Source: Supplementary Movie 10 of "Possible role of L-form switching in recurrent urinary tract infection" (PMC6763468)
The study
The authors study E. coli from older patients with recurrent urinary tract infection. They ask whether the bacteria can exist as L-forms (cells lacking a cell wall) and how they behave in urine and in living zebrafish larvae with or without phosphomycin, an antibiotic that blocks cell-wall synthesis.

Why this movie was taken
It follows bacteria inside a living host. Patient strain ST144 carrying a plasmid for cytoplasmic YFP was turned into L-forms in culture with phosphomycin, washed to remove the drug, and injected into the tail fin of wild-type larvae (3 days post fertilisation). After overnight incubation without antibiotic, anaesthetised larvae were imaged in agarose at 33 °C (Zeiss LSM 880, 63x oil objective). Two unlabelled panels apparently show the same field: left, phase contrast; right, YFP (white), marking the bacteria. The paper says striations in its phase contrast images are cartilage structures of the tail fin. The text gives about 80 min of observation; there are 16 frames, with no printed clock or scale bar, and the frame interval is not stated.

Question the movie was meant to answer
What do the bacteria do over time in the larva, in shape, size, number and position?

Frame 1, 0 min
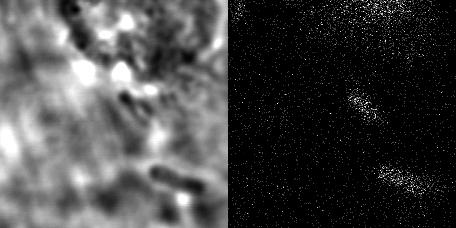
Patient *E. coli* are sitting in the tail fin of a zebrafish larva, and at least two of them are already rod-shaped. *E. coli* normally holds its rod form with a thin peptidoglycan wall between its two membranes, built along the cell's sides during elongation and across the middle at division. Phosphomycin blocks MurA, the first committed step in making wall precursors, so cells that survive without a wall become rounded, osmotically fragile L-forms. With the drug washed out, precursor synthesis can resume, and the movie tests whether these bacteria grow and divide as walled cells inside a host whose phagocytes could also clear them.

Cytoplasmic YFP marks two elongated bacteria. The lower one matches a phase-dark rod with a slightly paler middle, perhaps a cell preparing to divide or two daughters end to end. The upper one lies beside highly refractile fin material and is harder to outline. Their retained YFP argues that their membranes are intact. The rod shape suggests that they rebuilt a wall overnight, though a single frame cannot exclude walled cells that never converted. The diffuse signal deeper in the granular tissue above could be out-of-focus bacteria or host autofluorescence. No clearly round L-form is visible, and growth cannot yet be judged.

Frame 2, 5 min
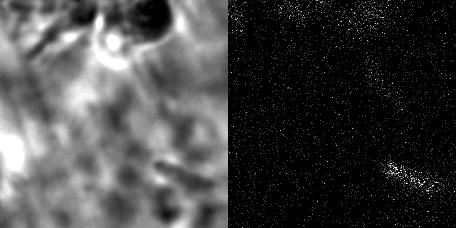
The lower bacterium keeps its rod shape and its cytoplasmic YFP, so its envelope still holds protein in and its wall probably still bears turgor. It spans perhaps a tenth more length than before. That would suit elongation at 33 °C, where new wall is inserted along the sides, but a small change in tilt or focus could produce the same difference. The paler middle is now less distinct and no daughters have separated, so imminent division gains no support.

The upper bacterium has nearly lost its YFP, leaving a faint, blurred streak lying a little closer to the granular tissue. Its neighbour stays bright, which argues against general bleaching. The fin texture has also changed throughout, so this cell has most likely left the focal plane as the tissue shifted. Lysis with YFP leakage remains possible. A dark rounded body with a refractile rim now sits in the tissue above; it could be a host cell, but no bacterium is visibly engulfed.

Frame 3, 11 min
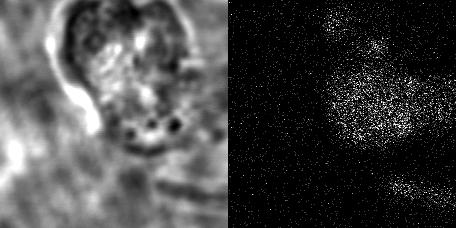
A large granular host cell has moved into the field, coming right up to the bacteria. Its size relative to the rod, refractile border, vesicle-filled cytoplasm and advance within minutes suggest a phagocyte, probably a macrophage or neutrophil, though no lineage marker confirms this. The dark rounded body seen at 5 min was probably its edge, and the diffuse signal noted above the bacteria at the start may have belonged to it.

Its lower part and adjoining tissue now give broad signal in the YFP channel without rod outlines. This could be YFP from digested bacteria, out-of-focus bacteria or host autofluorescence. The cell now covers the upper bacterium's last position, so that bacterium could be engulfed or merely hidden.

The lower rod remains outside and YFP-positive. It sits slightly farther away while a refractile landmark across the field has stayed put, so the arriving cell may have pushed it. Its YFP dims near the middle, perhaps an early division site, but the signal is noisy and no daughters have separated.

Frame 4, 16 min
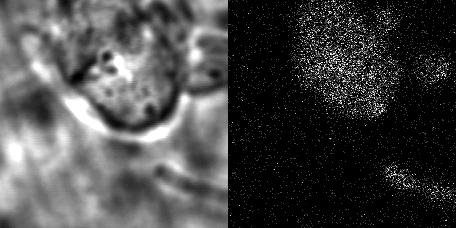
The host cell is actively reshaping beside the bacteria, supporting its reading as a motile phagocyte. Its leading margin has drawn back slightly and rounded into a smooth, refractile edge, while its vesicles have rearranged, as expected if actin remodels its cortex. The broad YFP-channel signal shifted with this cell and now fills much of its outline, so it belongs mainly to the cell rather than to bacteria behind it. A compact neighbouring body, probably a second host cell, also gives signal. Autofluorescence could explain both; YFP from digested bacteria could too.

Slightly stronger signal coincides with one dark inclusion near the first cell's margin, perhaps a phagosome holding bacterial material. No rod is resolved inside, so the upper bacterium's fate remains unknown.

The lower rod stays outside, YFP-positive. Its nearer end has swung toward the retreating margin, consistent with mechanical coupling through the tissue. The mid-cell YFP dip persists, which modestly favours a division site or joined daughters, but the rod reaches the field edge, so growth cannot be measured.

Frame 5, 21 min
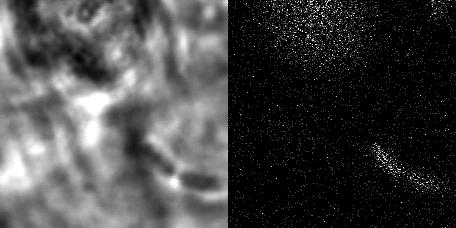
The lower bacterium now looks like two daughter cells joined end to end, late in division. Phase contrast resolves two short dark rods of similar length, meeting at a bright, narrow junction and bent at an angle there, as expected if a septum has formed but the poles have not separated. In *E. coli*, FtsZ-guided synthesis builds new wall at this site, so division here would imply restored wall synthesis. YFP falls at the bend to about a third of the signal in either daughter, and it had already dimmed near the middle at 11–16 min. The cytoplasms are therefore narrowly connected or already separate, since blur could bridge a thin, closed septum. Sharper focus may have revealed an existing constriction, so its timing is uncertain.

The suspected phagocyte has withdrawn from the bacteria or left the focal plane: its crisp margin is gone, and its YFP-channel signal is weaker, more diffuse and farther away. The signal near its dark inclusion is no longer distinct, so a phagosome gains no support. No second rod appears in the vacated area, leaving the upper bacterium's fate unresolved.

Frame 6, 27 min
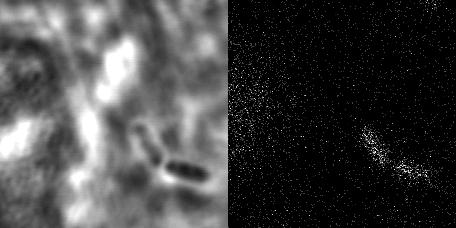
The bacterial pair still looks like two daughters touching at their new poles, probably with separate cytoplasms. YFP falls to about a quarter of either daughter's signal where phase contrast shows the narrow junction. That is little lower than at 21 min, so the septum may already have been closed then, and blur could account for what remains. Both daughters are straight, similar-length rods of even width, as expected of cells with restored walls. The angle between them is perhaps slightly sharper; in *E. coli*, amidases split the septal wall, and daughters can hinge before parting.

The suspected phagocyte has apparently moved sideways through the fin rather than toward the bacteria: the diffuse YFP-channel signal has left its former place and now overlies granular cytoplasm across the refractile fin material from the pair. A different host cell could have entered instead. Neither daughter is being engulfed, and no additional rod appears where the upper bacterium was lost.

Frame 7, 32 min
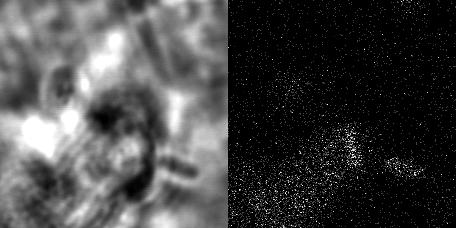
A host cell, probably a phagocyte, has pushed between the two daughters and displaced one of them. The large granular cell has crossed the fin material onto the site of the nearer daughter. That daughter's YFP still forms a streak about one bacterium long, now inside the outline of the host cell, shifted toward its interior and turned relative to 27 min. Its sister remains just outside the dark margin as a straight, YFP-positive rod. YFP drops close to background over about half a cell length between them, so the daughters no longer touch. Pushing by the host cell could have pulled a weakly joined pair apart, though septal splitting may already have finished.

Overlap is not engulfment: phase contrast resolves no rod or phagosome around the streak, and the bacterium could lie above or below the cell. The streak's compact shape argues against lysis. The broad, diffuse signal again travels with the granular cytoplasm, supporting a host-cell source. The sideways withdrawal described at 27 min was therefore temporary, unless this is another phagocyte. A smaller, compact dark body with a pale rim also appears beside the refractile fin material, with faint, diffuse YFP over it. It could be a bacterium out of focus or tilted, a rounded bacterium, or host material.

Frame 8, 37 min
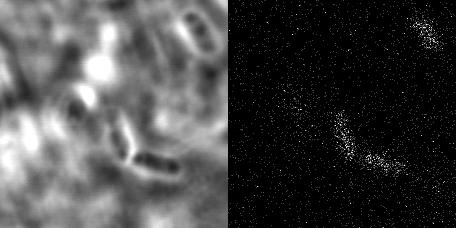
The suspected phagocyte has moved off or out of focus without carrying away the nearer daughter, so the host cell probably only covered or displaced that bacterium. Both daughters again appear as YFP-positive rods with sharp outlines, lying nearly end to end at an angle. The gap between them is narrower than at 32 min, which suggests the host cell had pushed them apart and the tissue relaxed, or that they stayed tethered by unsplit septal material. Intact rods after such contact fit restored, load-bearing walls. The broad YFP-channel signal has left with the granular cytoplasm, further supporting a host-cell source.

A third YFP-positive rod now lies across the tissue from the pair, its interior divided into dark segments by paler bands. These could be nucleoid-related or early septa. A trace of signal at that edge at 32 min suggests it drifted or came into focus, rather than arising by division here. Whether it is the lost upper bacterium cannot be told.

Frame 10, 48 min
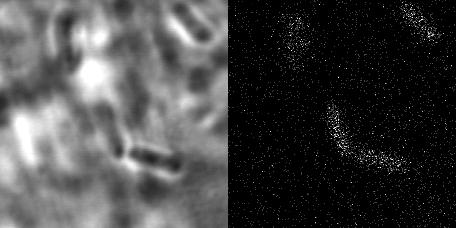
The two daughters are probably elongating as walled rods while still in contact at their new poles. The daughter farther from the granular tissue appears to lengthen by roughly a tenth over these 11 min at nearly constant width, as expected if *E. coli* inserts new wall along its sides. Its sister also seems longer, although its far end is blurred and changing focus or tilt could contribute. YFP at the junction has risen to about half the signal in the daughters, but phase contrast still resolves a pale gap there, so close apposition with blur is likelier than reopened cytoplasms. The angled contact has held since 37 min although the two stood apart at 32 min. That favours confinement by the tissue over unsplit septal wall.

The third rod stays intact, shifting and turning slightly. In the granular tissue, the compact dark body with diffuse YFP gives way between 43 and 48 min to an elongated one, about one rod length farther from the pair. This is probably another bacterium, out of focus, that shifted and came to lie flatter, perhaps moved by a host cell. A rounded bacterium becoming a rod seems too fast at 5 min, but the blur leaves its shape uncertain, and no engulfment is resolved.

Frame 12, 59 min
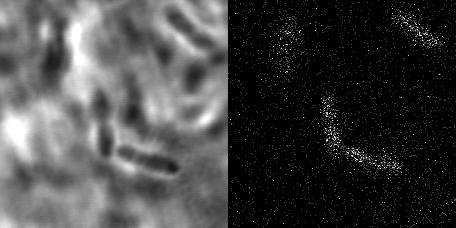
The daughter pair is probably still growing by inserting wall along its sides. The daughter farther from the granular tissue lengthens steadily, by about a fifth since 48 min in phase contrast, with little widening. Its YFP span grows by a similar fraction, so sharper focus alone is an unlikely cause. Its sister now appears as two dark segments separated by a paler mid-cell band, where YFP falls to a little under half of the signal on either side. A weaker YFP dip lay near the same place at 53 min, when its phase outline still looked continuous. An early second division site therefore seems likely, although segregated nucleoids or uneven focus could contribute. YFP also dips at the junction between the daughters, supporting separate cytoplasms, while their slightly sharper angle suggests hinging at poles still in contact.

The third rod also looks longer and faintly waisted, although it has moved inward from the field edge. In the granular tissue, the YFP patch still coincides with the dark body, strengthening its reading as an out-of-focus bacterium. A diffuse signal beside the pair, seen at 53 min, has gone, and no capture is visible.

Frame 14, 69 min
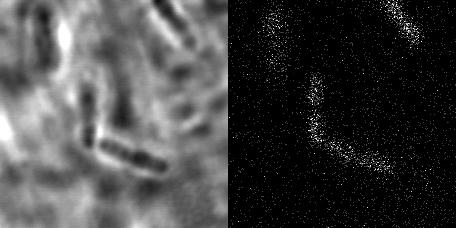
The nearer daughter is now well into a second division, and both daughters are still growing as walled rods. Its YFP falls almost to background at mid-cell, splitting it into two halves of similar length. The dip has deepened in place since 53–59 min, as expected if a septum is closing there and separating the cytoplasms. Phase contrast supports this less clearly: its paler narrowing now lies nearer the junction with its sister, so tilt may distort one of the two views. Its YFP span is about a fifth longer than at 59 min, although its far end is blurred. The daughter farther from the granular tissue lengthens by roughly a tenth at unchanged width, evenly over the interval, consistent with further wall insertion along its sides. A mid-cell YFP dip and paler half now appear in it too, perhaps an early septum, but only in this frame. The gap between the two daughters persists.

The third rod has pivoted and drifted partly out of view, more than the pair moved, suggesting it is loosely held by local tissue. The YFP patch and dark body in the granular tissue both look more elongated, favouring an out-of-focus rod. No engulfment is visible.

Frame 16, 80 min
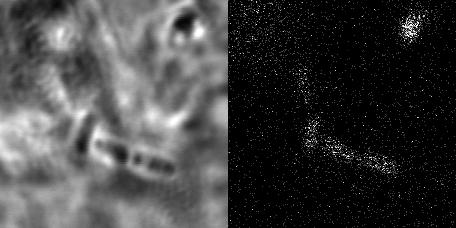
Both daughters are probably dividing again while a host phagocyte pushes through. The daughter farther from the granular tissue develops a distinct mid-cell constriction by 75 min, and pale bands now cross it around a short dark segment. YFP drops across this region to roughly a third of the signal in either half, which strengthens the early septum suggested at 69 min. Blur leaves it open whether the cytoplasms have separated.

A large granular cell arrived at 75 min and has since withdrawn or left focus, its diffuse signal fading with it. Meanwhile, the nearer daughter tilted or folded into a compact YFP patch. It now shows as a short, in-focus rod and a fainter streak beyond a gap where YFP reaches background. Each piece is about half the length the cell had at 69 min, so these are probably its two daughters, hinged at the septum seen then, with the farther one out of focus. Unrelated bacteria are possible but less likely.

The third rod has probably turned on end: near its position lies a compact dark spot with YFP more than twice as bright per area, as expected when looking down its length. At 75 min the spot is somewhat wider than the rod was, so rounding, even into an L-form, remains possible. By 80 min it is narrower, with a faint tail, which favours tilting. No engulfment is resolved.

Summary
*E. coli* keeps its rod shape by inserting peptidoglycan along its sides and divides by building a septum across the middle. Phosphomycin blocks wall-precursor synthesis; removing it lets synthesis resume. Here YFP-positive bacteria were already rods at 0 min, so any return from L-form to walled cell probably happened overnight, before imaging. In another *E. coli* study, rods returned about 9 h after this drug was removed (PMC7991099). The lower rod resolved into two daughters by 21 min, with a YFP gap at their junction. They elongated at similar width: the daughter farther from the granular tissue grew about 1.6-fold from 27 to 69 min and nearly doubled by 80 min, though tilt and focus add error. Both then began to divide again. The nearer daughter's mid-cell YFP gap deepened from 53 to 69 min, and two half-length pieces lay there at 80 min; the other was constricted by 75 min.

Large granular host cells, probably phagocytes, moved through at about 11–16, 32 and 75 min without resolved engulfment. At 32 min one displaced the nearer daughter, which reappeared beside its sister by 37 min. The upper bacterium's fate stayed unknown, and a third rod entered view by 37 min, then probably turned on end.

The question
This movie answers it largely for one lineage. The bacteria are mainly rods, and the followed pair shows repeated binary fission with elongation between divisions (21–27 and 53–80 min), as expected of walled cells growing in the larva without drug. The length doubling time of about an hour is approximate. One rod probably became four cells in end-to-end contact, although the last septa are not proven closed. The third rod moved in or came into focus, as did a blurred body in the granular tissue, so neither shows division. Position shifts as tissue and host cells move, with no clear swimming. The movie does not show an L-form becoming a rod: the wall is unlabelled, and the few compact bodies are blurred or probably rods seen end-on. Cells that never converted cannot be excluded.

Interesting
First, host cells press against the bacteria repeatedly without visibly taking them up. Patient strains might resist uptake, or these cells might simply be passing; confidence is low. Macrophage and neutrophil reporter larvae, imaged as z-stacks with control strains, would test this.

Second, the first two daughters stay in angled contact for most of an hour after their septum appears, although they stood apart at 32 min. Renewed contact suggests that tissue confines them; an elastic tether of unsplit septal wall is less likely. I am fairly sure of the contact, unsure of the cause. Membrane and fluorescent D-amino acid labels, compared with never-converted bacteria, could separate these.

Third, pale bands flank a short dark segment in the elongated daughter at 80 min. Two closely spaced septa could mean irregular division after reversion and might pinch off a minicell; one constriction with optical fringes or segregated nucleoids could mimic this. YFP is reduced across this region as one broad dip, which gives two septa no clear support. Confidence is low, as the pattern is clear in one late frame. Labelled FtsZ and DNA, followed longer, would decide.

